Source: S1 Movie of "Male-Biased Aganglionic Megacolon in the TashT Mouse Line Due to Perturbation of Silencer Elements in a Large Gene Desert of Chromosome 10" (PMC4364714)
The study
The authors study how neural crest cells colonise the embryonic mouse gut to form the enteric nervous system, and compare embryos with one (Tg/+) or two (Tg/Tg) copies of the TashT transgene insertion.

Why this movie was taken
It is the control example for live imaging of the migration front; S2 Movie is the Tg/Tg counterpart. The caption says only "control"; the text gives littermate controls as TashT Tg/+. An e11.0 embryo with its intestine exposed was cultured ex vivo, suspended in medium at 37°C, and imaged by confocal microscopy (10x objective, 250 µm thick stacks) over a 6 h culture. The single grey channel should be YFP from the pSRYp[1.6kb]-YFP transgene, which labels migrating neural crest derivatives; in this line it also labels non-neural-crest mesenchymal cells in the cecum and proximal hindgut. Frames carry no labels, clock or scale bar; frame interval and gut orientation are not stated.

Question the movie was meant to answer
How do enteric neural crest cells at the migration front move in a control gut, in speed and direction?

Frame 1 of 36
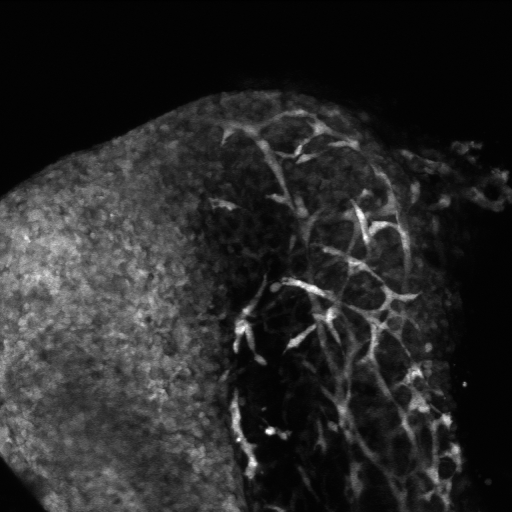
Enteric neural crest cells are colonising the wall of an e11.0 gut, where they will build the enteric nervous system. Vagal crest cells enter the foregut and advance tailward, reaching the cecal region around this stage. Other work shows they proliferate and travel mostly as contacting chains, drawn on by mesenchymal GDNF acting through RET, while endothelin-3 acting through EDNRB helps keep them undifferentiated. The cecum is a rich source of both ligands, and crest cells often slow there before entering the hindgut.

Here the YFP-bright crest cells already form an open meshwork: elongated cells join end to end into strands that loop around patches of unlabelled tissue. Toward the broad, densely speckled domain the network thins to forked strands and a few apparently isolated cells, so this is probably the migration front. That domain's closely packed, evenly labelled cells fit the non-crest mesenchyme known to express this transgene in the cecum and proximal hindgut; its diffuse YFP could hide any crest cells within it.

One frame cannot give speed or direction. The movie will test whether leading cells in a control gut advance persistently toward the presumed cecum, or pause, turn and exchange contacts.

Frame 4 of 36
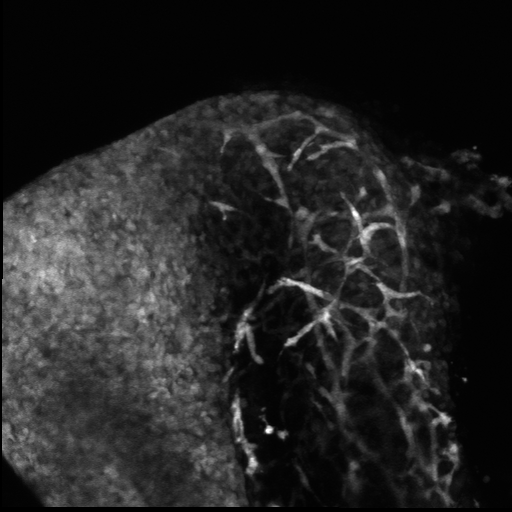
Crest cells are remodelling the network link by link while its overall layout holds. Near the front, one elongated cell sends a forked protrusion toward the presumed cecum, and its link to the junction behind thins almost to a break. Deeper in the network, a strand that merged with its neighbour now ends bluntly, its tail apparently withdrawn toward the junction it still contacts. Another cell pushes its tip further along the mesh, and at the far edge of the network a side link disappears as a cell swings to a new angle.

Such changes fit actin-driven protrusion at one end, actomyosin contraction at the other and turnover of cell adhesions, letting cells swap partners without dissolving the chain. A rounded profile beside a bright strand flattens into its tip, perhaps a cell joining it or a bulbous protrusion.

The forked, apparently isolated cells have barely moved. If the 36 frames span 6 h evenly, this is about 30 min: active reshaping, but little net advance yet.

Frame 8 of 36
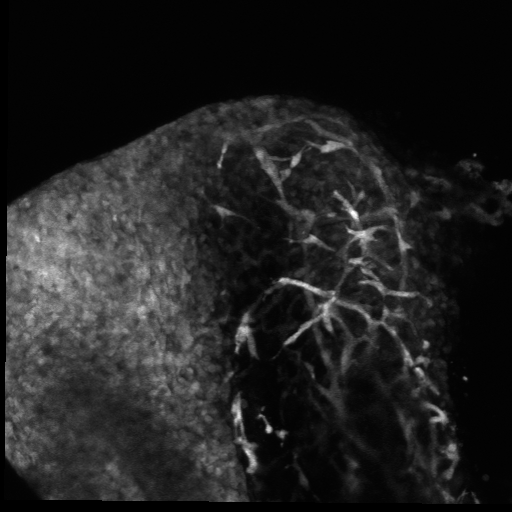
Crest cells at the front are trading contacts faster than they are advancing. Across the front's outer loop, one elongated cell releases its broad attachment to the bounding strand, sends a thin process to the neighbouring strand, then shortens and slides across to meet it, still tethered by a fine thread to the cell behind. Another, formerly anchored in the central mesh, pulls in its tail, becomes spindle-shaped and extends a fine process toward the presumed cecum. Nearby, a smooth hooked cell turns star-shaped and probes in several directions, while a link beside it thins and nearly parts.

Probably, actin-driven protrusions test new contacts while contractility and adhesion turnover free old ones. Because mesh openings provide several routes, individual cells can move sideways even if the population advances.

The larger forked cell now appears joined to the network by a thin arc, so calling it isolated was probably wrong, though overlap in depth could mimic contact. Stable junctions still hold most of the layout, with no coordinated forward shift yet.

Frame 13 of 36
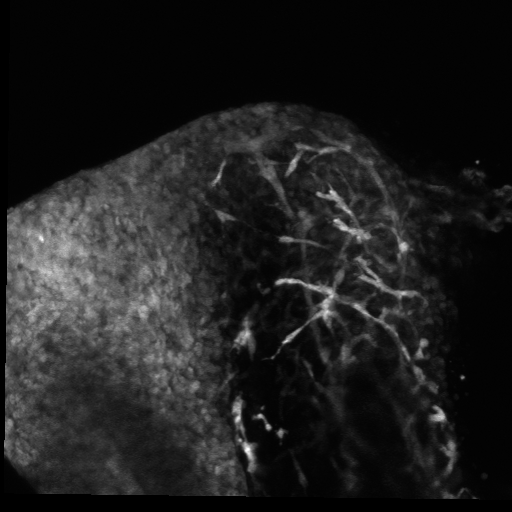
Several crest cells have shifted from probing in many directions to polarised movement, mostly toward the presumed cecum. At the network's cecal edge, a slender bright cell draws out of the end of the bounding strand and slides along the cecal margin, trailing a fine arc. The star-shaped cell withdraws its side processes and builds one broad, ragged leading end, and the forked cell beside it extends its tip the same way. The spindle-shaped cell moves ahead by nearly one cell length with a blunt front and a thin trailing tail. A biased GDNF–RET signal could favour one protrusion over its rivals, but the movie does not test this.

Direction still varies from cell to cell. In the outer loop, a small cell rounds up, gives up most of its hold on the neighbouring strand, lengthens again and meets a process arriving from the cell behind. The thin arc to the larger forked cell breaks into remnants, so that link was at best temporary. A cell on the bounding strand rounds into a bright body, perhaps before dividing, though no division is seen. The main hub stays anchored: leading cells advance individually while the network behind mostly holds.

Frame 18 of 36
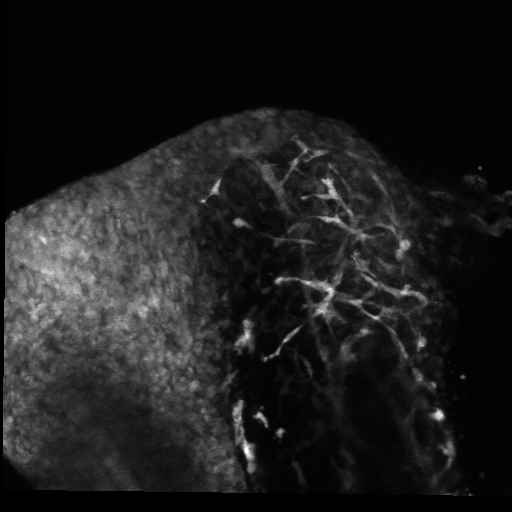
Front crest cells move in opposing directions: one advances while a close neighbour retreats. The slender leader on the cecal margin pushes a pointed tip forward and pulls its body after it, trailing a fine arc back to the network. The smaller forked cell beside it instead loses its leading process, rounds up and slips back about half a cell length toward the network, its tail joined by a thread to the spindle-shaped cell, which has stalled. Loss of front adhesion with continued rear contractility could explain this; rounding before division is also possible.

Behind them, the formerly star-shaped cell narrows its ragged end into a thin process arching toward the cecum, while its neighbour splits its front into two branches, so its polarity is not fixed. The small outer-loop cell stretches across to the adjacent strand again. The hub persists, but its lower arm becomes a spindle-shaped cell with a visible gap behind it.

A dimmer, smaller body swells beside the rounded cell on the bounding strand. The rounded cell keeps its size and brightness, so this is probably a second cell or an outgrowth rather than two equal daughters.

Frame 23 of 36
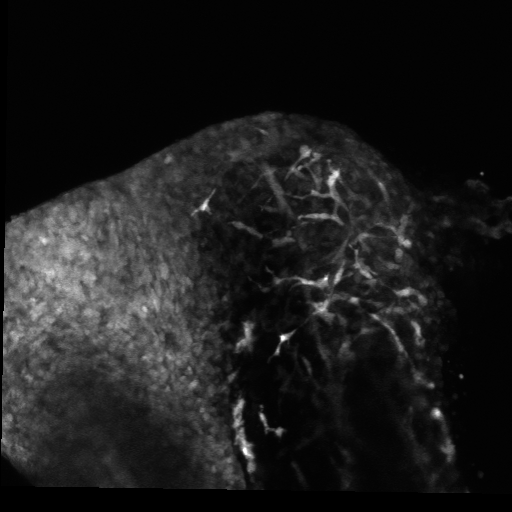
The crest network now breaks at its hub, leaving individual cells to move on their own. The arm facing the presumed cecum parts from the junction, drawing its rear into a blunt, forked end while its front branches into fine probing processes; a separate spindle-shaped cell lies behind the gap. The strand beyond also opens, so even the long-anchored hub was a temporary adhesion.

The leader keeps advancing toward the cecum. Its trailing arc fades, and it now has processes at both ends with no visible link to the network, suggesting that sustained contact is not required for forward movement. The rounded cell behind it lets go of its follower, pinches into two adjoining bodies and draws out as a two-part rod. This looks like a division of a front cell, so its retreat was probably mitotic rounding, although the two parts are not quite equal and chromosomes are not visible.

Contacts also form: two bright cells in the dark gap beside the cecum are again linked as one extends to the other. On the bounding strand the bright round cell, whole for some 40 min if frames span 6 h evenly, becomes two-lobed while a process appears beside it along the strand, probably another division. The dimmer body below it separates.

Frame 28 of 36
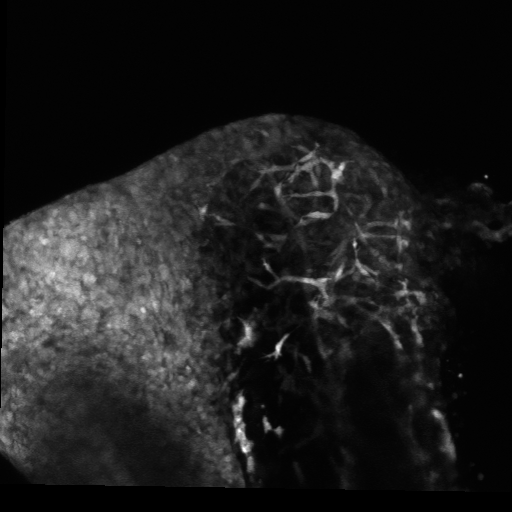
The front now advances by turnover of leaders, as the foremost crest cell stalls and a follower closes up on it. The leader pulls in its processes, rounds up and then dims without dividing visibly; its body hardly shifts, so it has stopped rather than retreated and may be sinking deeper. Meanwhile the two-part rod behind lengthens toward the presumed cecum and briefly forms a slender chain back to the network. It then parts at its middle: the front half nearly reaches the leader while the rear half stays beside the network, as separating daughter cells would. Losing contact may matter, because in mouse colon solitary crest cells follow an undirected random walk while chains advance (PMC4101823). This weakens my suggestion that lone cells advance well without contact.

Elsewhere, the network re-knits. A fine process from a mid-network cell reaches the next strand, and a new strand extends toward the cecum from the upper junction, closing mesh loops. The broken hub regains a curved bridge to its freed arm, while the cell below loses its thread to the hub and becomes spindle-shaped. Adhesions are evidently reversible, so breaks need not fragment the chain.

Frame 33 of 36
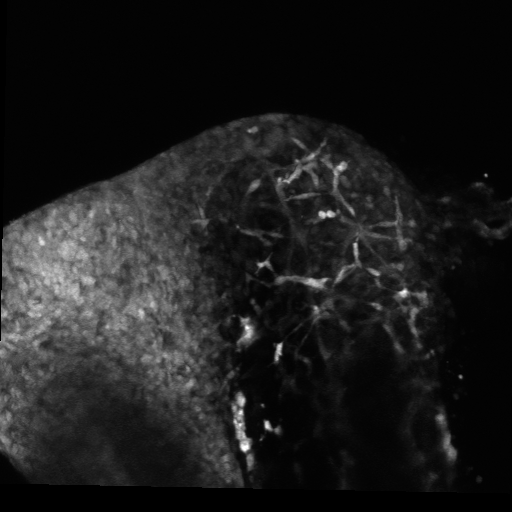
A follower overtakes the stalled leader at the front while another crest cell divides within the network, so the population colonising the gut advances and grows at once. The follower touches the leader, slides across its flank and pushes a process past it into the cecal tissue. The old leader stays put and narrows into a short spindle. Contact did not turn the follower back, and fresh polarity in a trailing cell now carries the front.

The spindle-shaped cell below the upper loop brightens, draws in its ends, rounds up and becomes two equal, touching spheres along its former long axis. This is the clearest division so far, although chromosomes remain unseen. If frames span 6 h evenly, rounding to splitting takes roughly 30 min, plausible for mitosis. Another cell on the bounding strand also rounds but does not clearly split.

Wiring changes around them: the bounding strand extends to the star-shaped junction deeper in the network, while its cross-link lets go on that side. The lower hub loses its regained bridge but sends fine threads to the detached cell below, which has shortened. The strand my last note had closing a loop toward the cecum is now a separate spindle-shaped cell, so that link was brief. Near the front, a forked arm shortens and the cell beside it breaks away, becoming star-shaped.

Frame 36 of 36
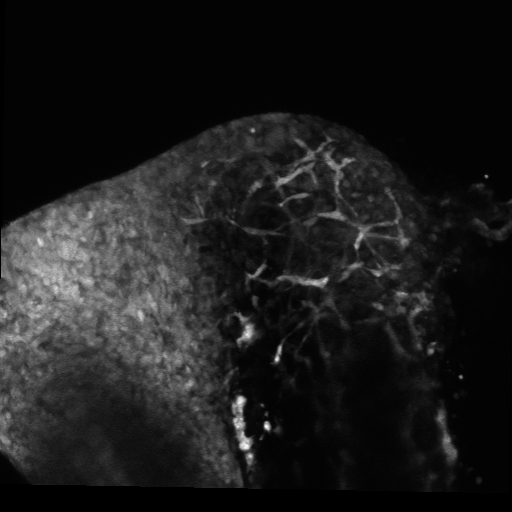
The newly divided crest cell's daughters rejoin the network almost at once, so division here seems to interrupt migration only briefly. The two spheres flatten, dim and send out processes, then form a spread body linking the bounding strand to the star-shaped junction; the boundary between daughters is no longer resolved. If frames span 6 h evenly, this takes 20–30 min, consistent with mitotic rounding giving way to renewed adhesion and actin-driven spreading. The other rounded cell on the bounding strand re-forms a forked end without splitting.

Links also re-form elsewhere. The spindle-shaped cell below the star-shaped junction closes its gap, while the star-shaped cell near the front narrows and meets a neighbouring process. The follower that passed the old leader is now the leading cell. It lengthens into the presumed cecum until its tip lies more than half a cell length beyond the old leader, and elongated cells behind it nearly align into a chain back to the network.

Overall, this control front advances in small, uneven steps, with individual cells turning, retreating, swapping contacts and taking over the lead. Without a scale or confirmed orientation, I cannot give an absolute speed or prove a rostrocaudal bias.

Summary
Enteric neural crest cells colonise this e11.0 gut as a shifting network. Probably, actin-driven protrusions make new contacts while contractility and adhesion turnover release old ones. If 36 frames span 6 h evenly, each is about 10 min. Over the first 70 min (frames 1–8), links changed but the layout held. By about 3 h (frame 18), front cells had polarised, though one advanced while its neighbour rounded and slipped back. From about 3.3 to 3.8 h (frames 20–23) the hub broke and the rounded cell probably divided; by 4.5 h (frame 28) the hub had partly reconnected and a follower had closed on the stalled leader. By about 5.5 h (frame 33), the hub had opened again, the follower had passed the leader, and a cell within the network had apparently divided; its daughters soon relinked. By the end, crest cells occupied part of the initially sparse zone beside the presumed cecum, with elongated cells almost aligned into a chain behind the foremost. The deeper network lost about 80% of its signal, against 20% near the front and 12% in the presumed cecum. Uniform bleaching cannot explain that; tissue shifting out of the imaged depth probably does.

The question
The movie answers partly. Front cells move in bursts, with pauses, turns and retreats. Individuals head in different directions, but the population shows a modest bias toward the presumed cecum: comparing frames 1 and 36, its edge gains slightly over one cell length after correction for tissue drift. The first leader covers nearly two cell lengths in frames 8–24, mostly along the cecal margin, then stalls for over an hour. The follower moves about one cell length in frames 28–36 and takes the lead, so the front advances by relay. Absolute speed cannot be measured without a scale and frame interval, and unconfirmed orientation leaves rostrocaudal direction inferred. Comparison with Tg/Tg embryos needs tracking of many cells and guts.

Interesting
1. A bright strand beside the hub occupies nearly the same place in frames 1, 8, 18, 28 and 36 while its connections change. It could be an anchored cell or a favoured route reused by successive cells. The position is fairly certain, the identity is not. Photoconverting one cell would distinguish these.

2. Bright cells lie in the dark gap beside the presumed cecum, away from the main network. They could be crest cells taking a mesenteric shortcut to the hindgut, as reported in E11.5 mice (PMC4101823). One elongated structure looks more beaded by frames 30–36, suggesting rounding or death. Confidence is low; SOX10, vascular and cleaved caspase-3 staining would help.

3. The apparent division in frame 33 is followed by daughters spreading back into the network by frame 36. At the front, the rounded cell of frames 17–20 pinches in two at frame 21, and its front half becomes the follower that takes the lead. Division may therefore cost little connectivity and may even supply new leaders. I am moderately confident of the first and less so of the second; a nuclear reporter with membrane labelling could confirm mitosis and time relinking.

